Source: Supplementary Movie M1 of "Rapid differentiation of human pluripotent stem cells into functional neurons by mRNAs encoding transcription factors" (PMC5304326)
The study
The authors transfect human pluripotent stem cells with a cocktail of synthetic mRNAs encoding five transcription factors (NEUROG1, NEUROG2, NEUROG3, NEUROD1, NEUROD2), add small molecules, and test what kind of cells they obtain and how these cells behave.

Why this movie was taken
It is part of the functional testing of cells derived from TkDA3-4 human iPS cells, on Day 7 after transfection, grown on glass coverslips. Cells are loaded with the calcium dye Fluo-4 AM (shown in grey, brighter when intracellular calcium rises). Single-panel widefield fluorescence, 20x objective, CCD camera, images captured at 2 Hz at room temperature under perfusion. Electric field stimulation in these experiments is 40 Hz, 500 µs pulses for 5 s. Some recordings used 0.5 µM tetrodotoxin (TTX), a sodium channel blocker; the caption does not say whether this one includes it, or when stimulation is applied. No clock or scale bar is visible in the frames supplied. The file contains many repeated frames, and the last supplied frame is almost black for an unstated reason.

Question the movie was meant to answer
Does Fluo-4 signal in these cells change with electric field stimulation, and if so, in which cells and how over time?

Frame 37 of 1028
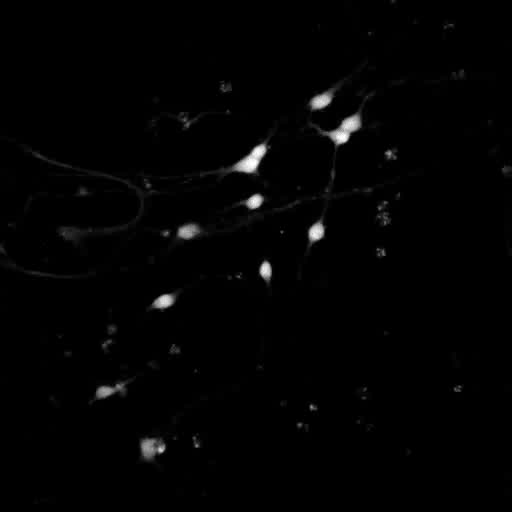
These are living cells that the five proneural transcription factors have apparently pushed toward a neuronal form within a week. About a dozen have compact, mostly spindle- or teardrop-shaped bodies that send out one or two thin processes, some running many cell lengths and passing close to neighbours. That shape suggests neurons, but does not show that they are excitable or joined by synapses.

In a working neuron, a field pulse depolarises the membrane, sodium channels fire an action potential, and voltage-gated calcium channels open. Calcium enters, binds Fluo-4, and is then cleared by pumps, exchangers and internal stores over seconds. The 5 s train delivers 200 pulses, so at 2 Hz imaging any response would appear as a summed calcium rise rather than separate spikes. If TTX is present, it should remove the part that depends on sodium spikes.

The bright bodies have taken up and retained the dye, while their processes look dimmer, largely because they are thin. The dim cell at the end of a thick, looping process may hold less dye or less calcium. Fluo-4 brightness mixes dye load, cell thickness and calcium, so this single frame cannot say whether the cells are resting or already active. The speckled clumps between them are probably remnants of dead cells.

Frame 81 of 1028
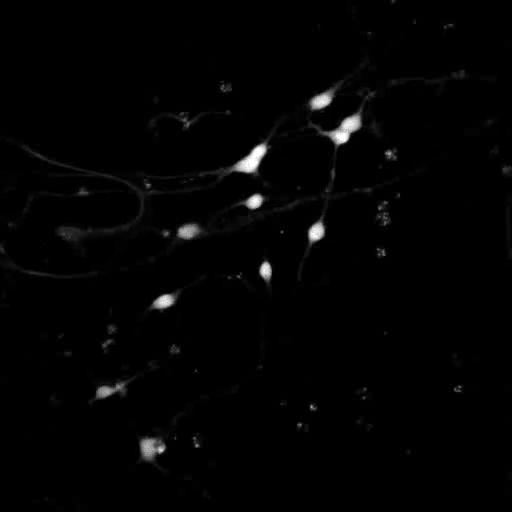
The cells hold a steady resting calcium level through most of this interval, then begin to take up calcium just before its end. Most bodies brighten together in a single step of roughly a tenth: the blocky cell gains about a fifth, the topmost cell about a seventh, and the small cell above the blocky one hardly anything. The step is shared by separate cells while the speckled remnants stay the same, so neither brighter illumination nor compression explains it. It probably marks the first image taken as a stimulus train starts, when only some of the pulses have arrived. Before it no cell flashes and decays, which fits neurons at rest with influx and clearance in balance.

Thin processes also become easier to trace, especially those running away from the paired cells and from the blocky cell. Part of this is probably early calcium entry, since neurites have much membrane for their volume, though video compression resolving faint detail can add to it in the thinnest ones. They follow existing paths, so this is not growth. The bodies are still below the display limit, so this small rise can be read. It cannot say whether sodium spikes carried it or whether TTX is present.

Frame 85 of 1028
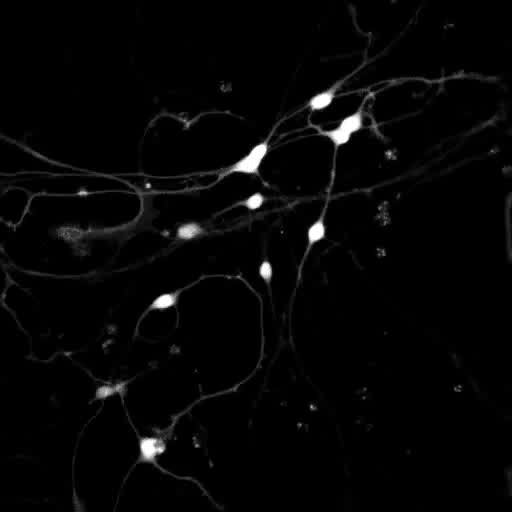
Nearly all the cells raise their calcium together, along their whole length, so the small rise seen just before now becomes a large one, as expected a few images into a stimulus train. Most bodies brighten to the display limit, hiding the size of their rise, while neurites that were barely visible light up many cell lengths away. The speckled remnants lying clear of neurites stay the same, so brighter illumination is not the cause. The jump within a few frames is far too fast for growth.

The field probably makes the membranes fire and opens voltage-gated calcium channels in bodies and neurites alike. Such synchrony suggests that each cell is driven directly, so synapses need not be involved. Sodium spikes are likely, but without knowing about TTX, direct opening of calcium channels remains possible.

The looping-process cell stays dim but responds as promptly as the rest: its body and the bend of its process about double in brightness. It probably holds little dye, or is thin and flat, rather than being inexcitable. The oval cell nearest it brightens less than most, perhaps because it is slower or less excitable, and the small cell above the blocky one rises only slightly. The lit neurites also correct my first count: several cells, including the blocky one, have more than two processes.

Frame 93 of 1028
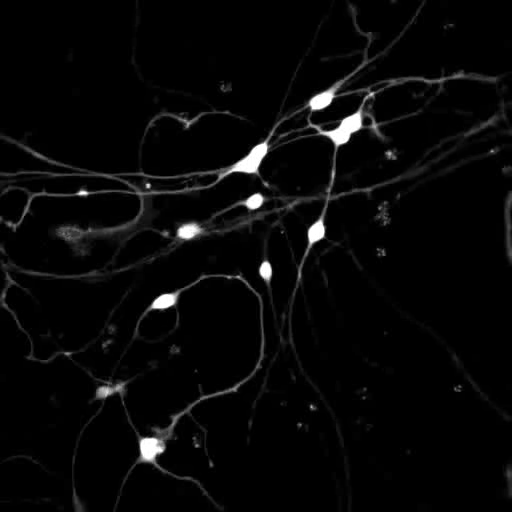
The neurons keep accumulating calcium, as expected if a stimulus train is still running and each pulse adds calcium faster than pumps and exchangers can remove it. The rise builds over successive images: neurites roughly double again, and very thin ones, including a long process running away from the cell group, become continuous over many cell lengths. The long process joining the teardrop cell to the blocky cell brightens on the same time course from one end to the other, with no front spreading from a body, which fits local calcium entry along the neurite better than diffusion from the soma. Most bodies are already at the display limit, so neurites now report the response best.

The oval cell climbs steadily to the display limit, so my suggestion that it was less excitable looks wrong; it was slower to rise, or simply started dimmer. The looping-process cell adds little now because it made most of its rise at once, although the outer arm of its process is still gaining. The small cell above the blocky one climbs only slightly. The cells therefore differ in how fast and how far they respond. The TTX question remains open.

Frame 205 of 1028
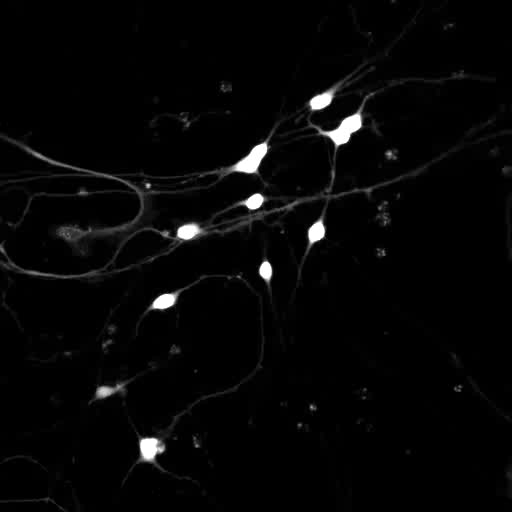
The neurons first finish loading and are now clearing the calcium they took in, probably because the stimulus train has ended and pumps, exchangers and mitochondria outpace entry. Most neurites peak at about frames 119 to 127, roughly 44 frames after the first step. New images appear about every four frames, so at 2 Hz that is about 5 to 6 s, close to the length of a 5 s train. They then fade gradually, and many of the thinnest drop back out of view, while the speckled remnants keep their brightness, so bleaching is unlikely. The blocky cell's process takes about 36 frames to lose half of its rise, far longer than the few images in which it gained half, as expected when channels open quickly but transport removes calcium gradually. Most bodies are still at the display limit, although their clipped cores begin to shrink.

The cells are not all in step. The small cell above the blocky one climbs slowly and peaks last. The oval cell's long processes also peak slightly late, then clear more slowly, so they are still brighter than at the previous frame. The looping-process cell, which rose early, has hardly begun to fall, while the outer arm of its process has gained. Its clearance is probably slow; stronger buffering or calcium release from stores could explain this.

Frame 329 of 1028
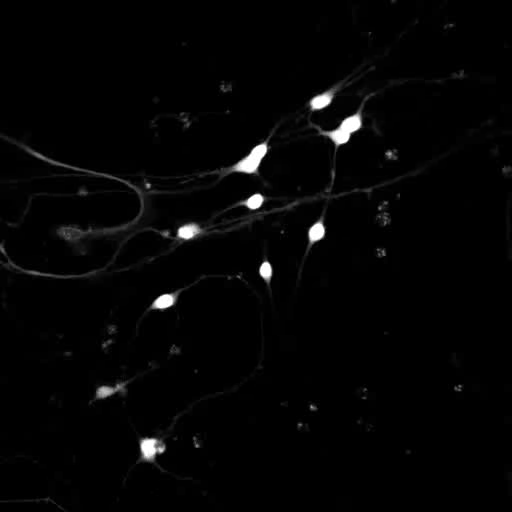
The neurons continue to restore low calcium, with no second rise, so removal still exceeds entry and no new stimulus response is evident. Neurites fade along their length and the faintest drop out of view, while the speckled remnants stay steady, which again argues against bleaching.

Recovery can now be seen in the cell bodies too. The clipped cores shrink in most of them, by about half in the blocky cell and by more than a third in the topmost cell, and the two-lobed body separates into what look like two touching cells as its glare recedes. Somata probably lag behind neurites because they have more volume to clear per unit of membrane, although the display limit still hides the true fall at their centres.

The oval cell and the long processes beside it are now declining, so they were slow rather than locked in a high-calcium state. The looping process fades by about a fifth, less than the oval cell's processes, so its clearance is slower but under way. A reversible transient suggests working calcium handling in most cells, but does not settle whether sodium spikes triggered it.

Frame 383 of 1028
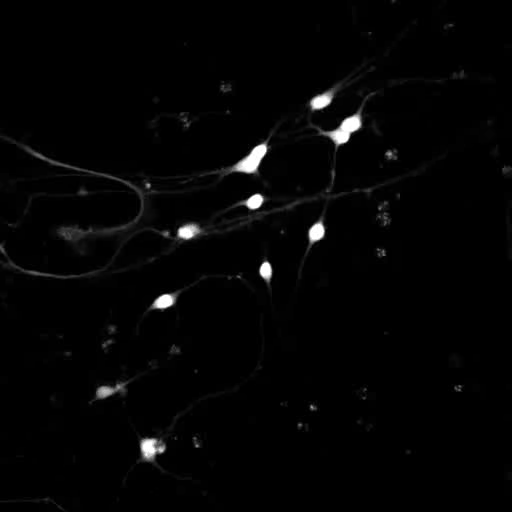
The neurons are still bringing calcium down, but only slowly, and no new rise interrupts the decline. The far ends of the long neurites fade a little more while the speckled remnants hold steady. The paired cells show a deeper cleft between them, and the blocky cell loses some of its glare so that its uneven interior shows, as expected if their calcium keeps falling. The clipped cores of most other bodies shrink as well, so recovery is general even though their centres remain at the display limit.

This looks like the tail of the transient. Clearance probably slows because pumps and exchangers work less fast as calcium approaches rest, and mitochondria may be handing back calcium they took up during the load. The looping process falls by about a seventh, in proportion to the other slow processes, so it is clearing rather than sitting at a fixed raised baseline. With no spontaneous flashes and no neighbour re-exciting another, these frames give no evidence of network activity after the stimulus.

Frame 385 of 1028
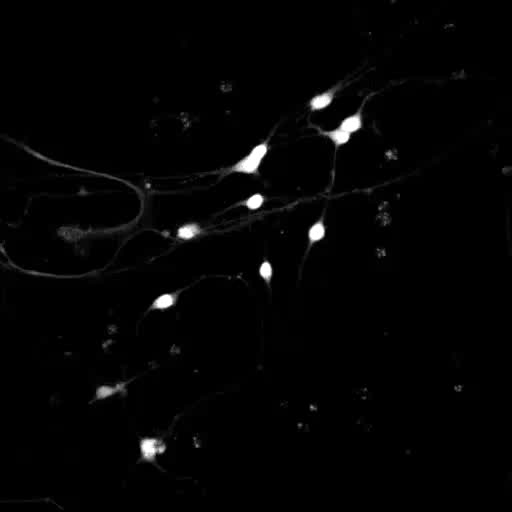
The neurons show no convincing new calcium event over these two frames; they are most likely still in the slow tail of recovery. Cell bodies, including the blocky cell and the paired cells, keep their brightness and outlines, and the looping process is essentially unchanged.

Only the faintest neurites drop out: the long process above the blocky cell breaks into segments, and the far ends of several others vanish. Calcium clearance should dim a neurite more smoothly, and nothing suggests that these processes retracted or broke. A refresh of the compressed video, which discards faint detail, explains the abrupt loss better.

This weakens part of my earlier reading, because some of the dropout of the thinnest neurites that I attributed to calcium removal may also be compression. The dimming of the blocky cell and of the thicker processes remains the better evidence for recovery.

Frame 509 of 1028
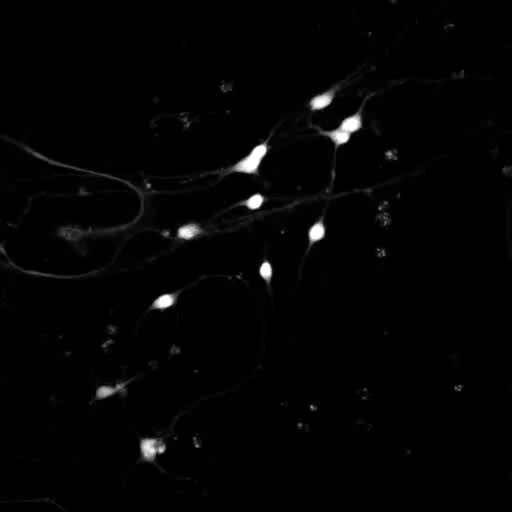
The neurons are still slowly lowering their calcium, and none shows a second rise or a spontaneous flash. The fall is now plainest in the bodies: the blocky cell drops clear of the display limit so that its interior shows, the oval cell nearly does, and the clipped cores of the topmost and paired cells shrink to about half or less. The long processes beside the oval cell dim gradually while the speckled remnants hold steady. The looping process and its cell body fade by about a fifth, which favours slow clearance over a permanently raised baseline.

Most bodies are still brighter than before the response, when they lay below the display limit, so they probably still hold some of the calcium they took in. The pumps and exchangers have returned them toward rest but not to it.

The long process above the blocky cell can be followed again along its old path while its cell dims rather than brightens. That supports compression as the cause of its earlier break-up. The continued quiet gives no sign of self-sustained network firing, but cannot exclude single spikes too small to see.

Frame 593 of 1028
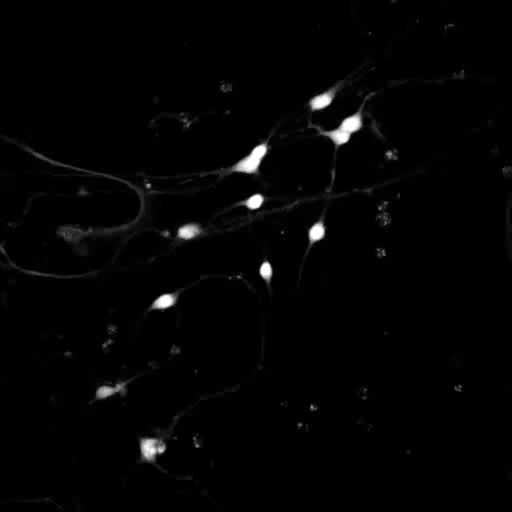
The neurons drift a little further toward rest, then begin a second shared calcium rise in the last image of the interval. Until then the slow tail continues: the blocky cell and the looping process dim gently, and none flashes. The bodies then step up together, by about a fifth in the blocky cell and a seventh in the topmost cell, with a smaller gain in the small cell above the blocky one. The looping-process cell brightens in its body and bend, while the speckled remnants do not change. Such a small, abrupt, shared step closely resembles the start of the first response, and probably marks a second stimulus train beginning.

Some neurites also become clearer, including the long one above the blocky cell and a short one beside the paired cells. Because their cells brighten at the same moment, local calcium entry is now a better explanation than compression for much of this, though the faintest lines may involve both.

The oval cell, the right-hand teardrop cell and the lower teardrop cell hold nearly steady, so the start is not equal in all cells. Most bodies had not fully returned to their first resting level, so this rise builds on a partly recovered baseline.

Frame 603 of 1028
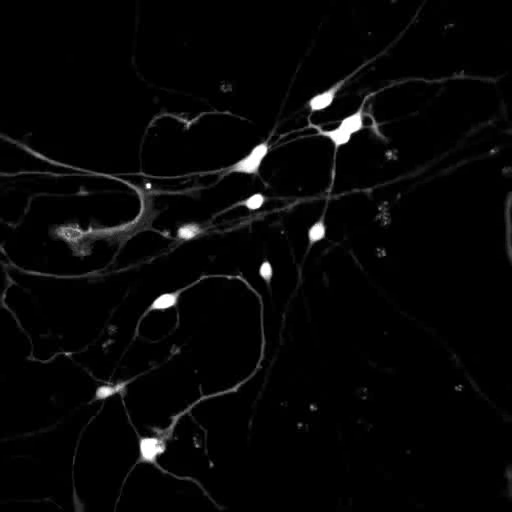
The neurons drive their second calcium rise upward, most likely because another stimulus train is running. It began about 514 frames after the first, roughly 64 s if each image is held for four frames. Neurites across the field light up together along their known paths, while the speckled remnants stay steady. The blocky cell whitens and the cleft between the paired cells disappears in glare, so their bodies take up calcium too.

Responding again means the first train did not exhaust or badly injure these cells: their calcium channels are available again, and clearance had restored a usable gradient. A spontaneous network burst could also be shared, but the earlier quiet makes direct field drive likelier. TTX status remains unknown.

The cells do not simply repeat themselves. The looping-process cell now nearly triples its signal in and around the body, and the small cell above the blocky one gains about half, both more than at this stage of the first response. The oval cell rises only modestly, the right-hand teardrop cell less still, and the lower teardrop cell does not change, although all three brightened strongly before. Their channels may be incompletely recovered, or the field may now fall short of their threshold. Fine processes of the small cell reach neighbours, but contact does not show synapses.

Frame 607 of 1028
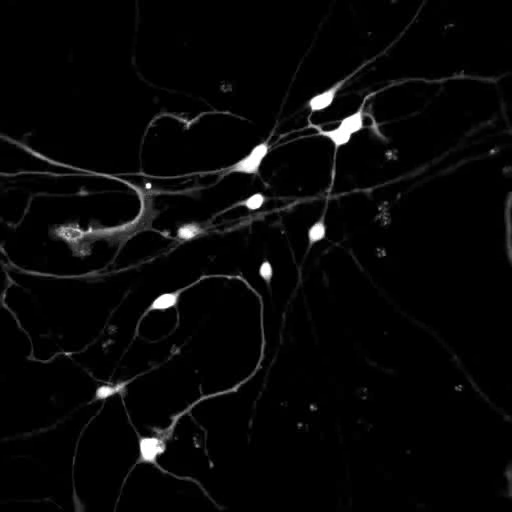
The neurons are still adding calcium in this second response, so entry continues to outpace removal while the presumed train runs. Only about one new image separates these frames, yet thick and thin neurites alike brighten, the process of the blocky cell by about a fifth, and the speckled remnants do not. Because thick processes gain as well as faint ones, this is real accumulation rather than the video resolving detail.

The bodies that can be judged rise too. The looping-process cell gains nearly a fifth along its bend, the small cell above the blocky one gains a little less, and the oval cell climbs only slightly. The lower teardrop cell stays flat. The difference between cells that respond strongly this time and those that respond weakly is therefore widening rather than evening out, as expected if each cell's own excitability or calcium handling, not a shared limit, sets its rise.

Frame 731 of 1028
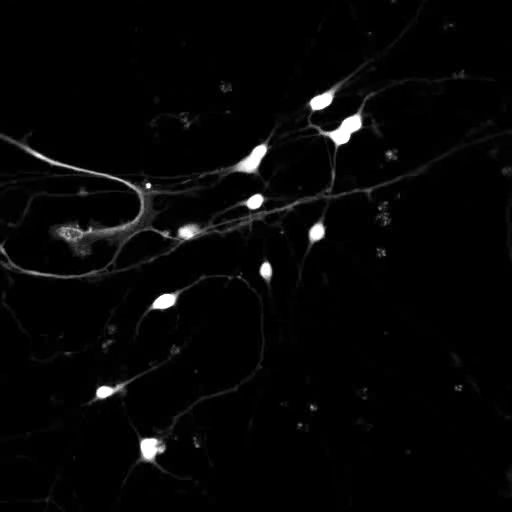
The neurons first take in more calcium and then clear it, so the second response has passed its peak, probably because the train has ended and removal outpaces entry. Most neurites peak at about frames 625 to 645, commonly near 637, so the rise again lasts about 44 frames, or 5 to 6 s at 2 Hz. They then fade steadily and many of the thinnest disappear, while the speckled remnants hold steady. Two rises of the same length, both close to 5 s, are what two identical stimulus trains would give, and are hard to expect from spontaneous bursts.

The sizes differ between cells. The looping-process cell reaches far above its first peak, with its bend gaining about twice as much as before and its body about three times. The small cell above the blocky one also rises higher and stays bright. The blocky, paired and topmost cells match their first response. The oval cell gains less than half as much and climbs slowly, the right-hand teardrop cell is weak, and the lower teardrop cell hardly responds. No general loss of excitability can explain changes in both directions; residual calcium, channel inactivation or changed stores may act differently in each.

The outer arm of the looping process stays brighter than at the start while most thin neurites are dimmer, again suggesting slow clearance there.

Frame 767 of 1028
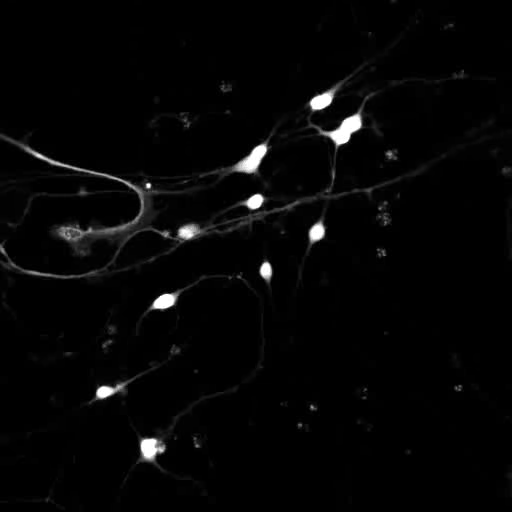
The neurons continue to clear calcium after the second response, gradually and without a new rise. Neurites fade along their lengths: the long process above the blocky cell dims even in its thicker stretch, as do the far end of the process that crosses the cell group and the upper neurite of the topmost cell. The speckled remnants hold steady. Several of the faintest branches drop out of view, but compression may contribute there.

The oval cell also loses glare, so its uneven interior shows again, and the long processes beside it dim by about a seventh. The looping process fades by about a tenth and its cell body somewhat more, from a high peak, so it too is recovering and its larger second load was not a lasting overload. The small cell above the blocky one changes least and may be clearing slowest this time.

Most other bodies remain clipped at their centres. The second recovery follows the same broad course as the first, suggesting that pumps and exchangers still cope after repeated loading; it says nothing about whether sodium spikes were needed.

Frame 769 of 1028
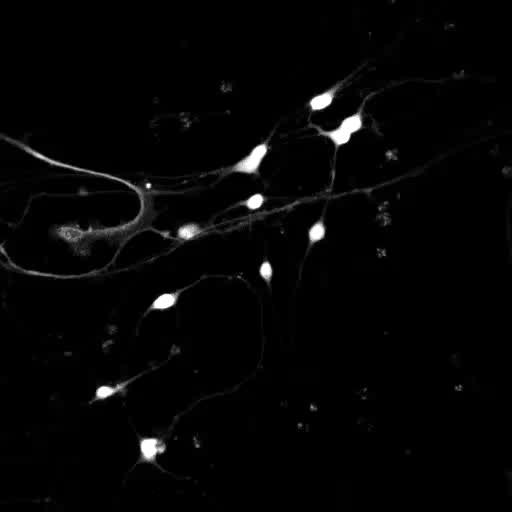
The neurons show no new calcium event over these two frames and are most likely still in the slow tail of their second recovery. Cell bodies hold their brightness and outlines, including the oval cell with its uneven interior, and the looping process and the long process curving below it stay essentially the same.

Only the faintest neurites drop out, and abruptly: the far upper neurite of the topmost cell shortens, and the blocky cell's fine lower branches and a thin process near the lower edge break up. Real clearance should dim thick and thin neurites together and gradually, and retraction would not strike several cells at once. The same sudden loss occurred 384 frames ago, so a regular refresh of the compressed video is the likelier cause. Recovery is therefore best judged from the thicker processes and the oval cell, which had already dimmed before this step.

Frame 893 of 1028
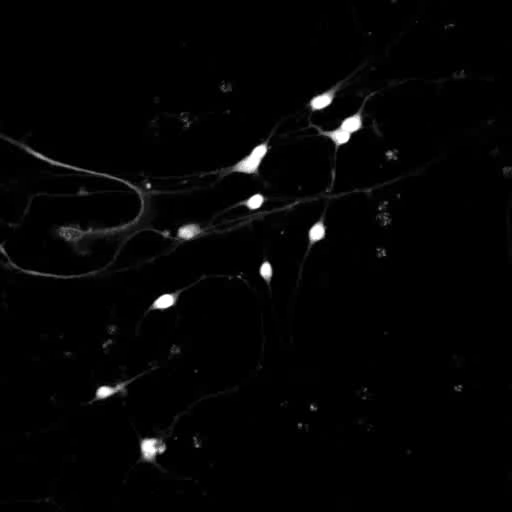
The neurons carry their second recovery further, gradually and without a third rise, so calcium removal still exceeds entry. The fall reaches more of the cell bodies: the paired cells regain a dark cleft, the blocky cell shows its uneven interior, and the oval cell loses its brightest glare. The long process crossing the cell group dims even in its thicker stretch, so compression alone cannot explain the fading.

The looping-process cell, which loaded most this time, now shows the largest visible fall: its bend loses about a third of its brightness, with its arm and body. It is still well above its first resting level, as expected of a cell that clears slowly from a high load, perhaps because a thick process has little membrane for its volume. The small cell above the blocky one declines slowly too. The speckled remnants hold nearly steady, arguing against general bleaching, although slow dye loss from individual cells could add to the decline.

A few fine neurites become clearer while thicker ones dim, so compression recovering faint detail is likelier than firing. The continued quiet fits activity driven by the stimulus rather than by the cells themselves.

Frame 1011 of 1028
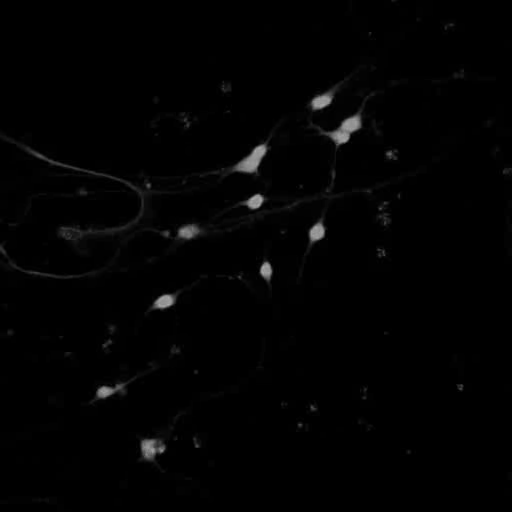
The neurons stay quiet in the slow tail of their second recovery for most of this interval, then the whole picture darkens from about frame 999, which is very unlikely to be biology. Before that step the looping process loses about another quarter of its brightness, the blocky cell and the small cell above it dim slightly, and other bodies and neurites change little, with no third rise or spontaneous flash. Calcium is near its resting balance in most neurites, but the looping process and several bodies are still brighter than before the first response, so recovery looks incomplete.

The late drop takes every cell down together, including the slow looping process, and the speckled remnants dim as well. Pumps and exchangers could not clear cells with such different kinetics in step, and lysis or dye loss would not strike them all at once. The formerly saturated bodies also become evenly grey at a similar level, as expected if the finished video is being faded out, which would fit its almost black last frame. This dimming therefore says nothing about calcium.

The movie thus shows two shared, largely reversible calcium rises, probably stimulus-driven, whose size changed between trains in several cells; TTX status and synaptic connection remain unresolved.

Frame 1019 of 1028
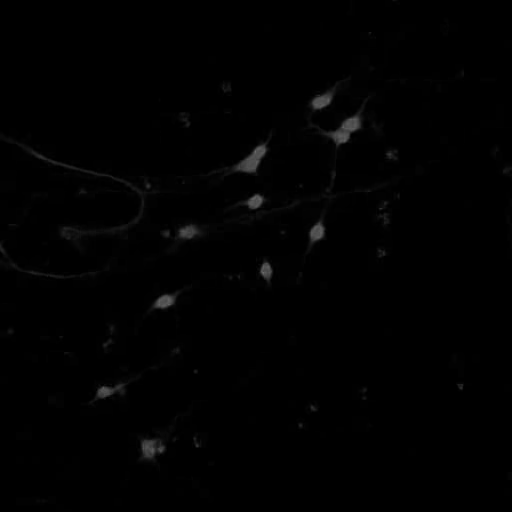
The neurons show no calcium event that can be read here; the continuing loss of signal is almost certainly the finished video fading out. Every cell body, the slow looping process and the speckled remnants dim together in even steps, whereas in both real recoveries the cells fell at different rates and the remnants held steady. The order of brightness among cells also survives: the oval and blocky cells remain duller and uneven inside, while most other bodies are nearly flat grey, as expected if their clipped plateau is simply being scaled down. The fade therefore cannot restore the hidden calcium changes in those bodies.

Thin neurites disappear from view because they were faintest to begin with, not because they retract. The bodies and thicker processes keep their outlines, with no obvious swelling or beading, so the cells show no gross damage after two responses, although subtler injury would be missed.

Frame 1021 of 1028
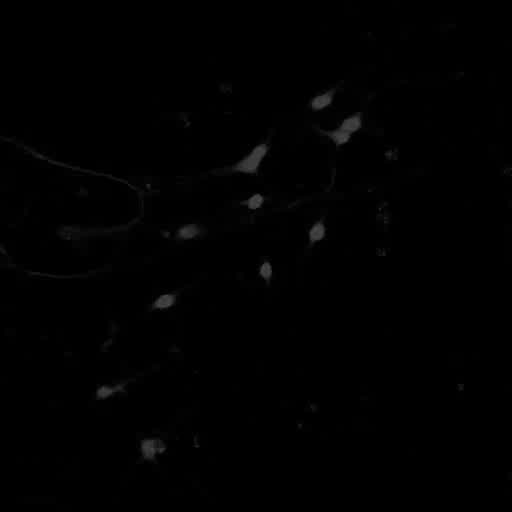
The neurons show no readable change in calcium over these two frames, because the video fade still governs the signal. Cell bodies, the looping process and the speckled remnants darken together. The bodies stay in place with the same outlines, and the oval cell and the looping-process cell remain dimmer than the well-loaded bodies. Calcium clearance would not keep such different cells in step, nor act on the remnants. Fine neurites, such as those joining the paired cells to the cell below, break up as their weak signal nears black and compression discards it, so this is not retraction.

The evidence about the cells therefore ends before the fade.

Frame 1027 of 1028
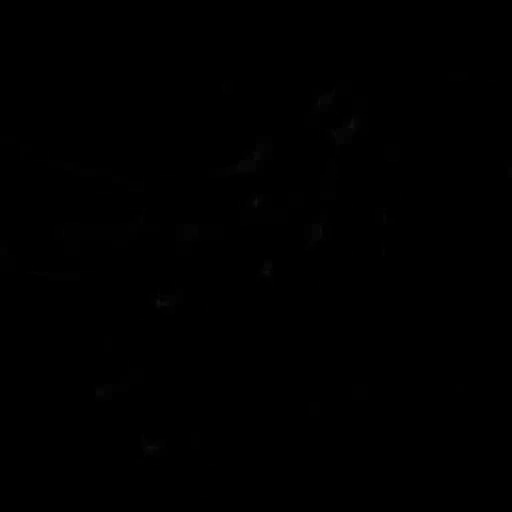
The neurons show no readable calcium change in these last frames, because the video fade has taken nearly all the signal from cells and speckled remnants alike. The bodies shrink to blocky fragments and the looping process breaks into segments, but what survives lies at the cells' earlier positions. This is faint signal being lost to compression, not lysis, retraction or final calcium clearance.

The physiology therefore rests on what came before: two shared, fast-rising and slowly reversing calcium responses of equal length, clearest in the neurites. Several cells changed their response between the two, the looping-process cell rising more and the oval and teardrop cells below it in the group rising less. That pattern fits cells with working calcium entry and removal, probably driven by two stimulus trains. Fluo-4 reports calcium rather than spikes, so with no stimulus marker or TTX information the role of sodium channels stays unproven, and synaptic connection was not tested.

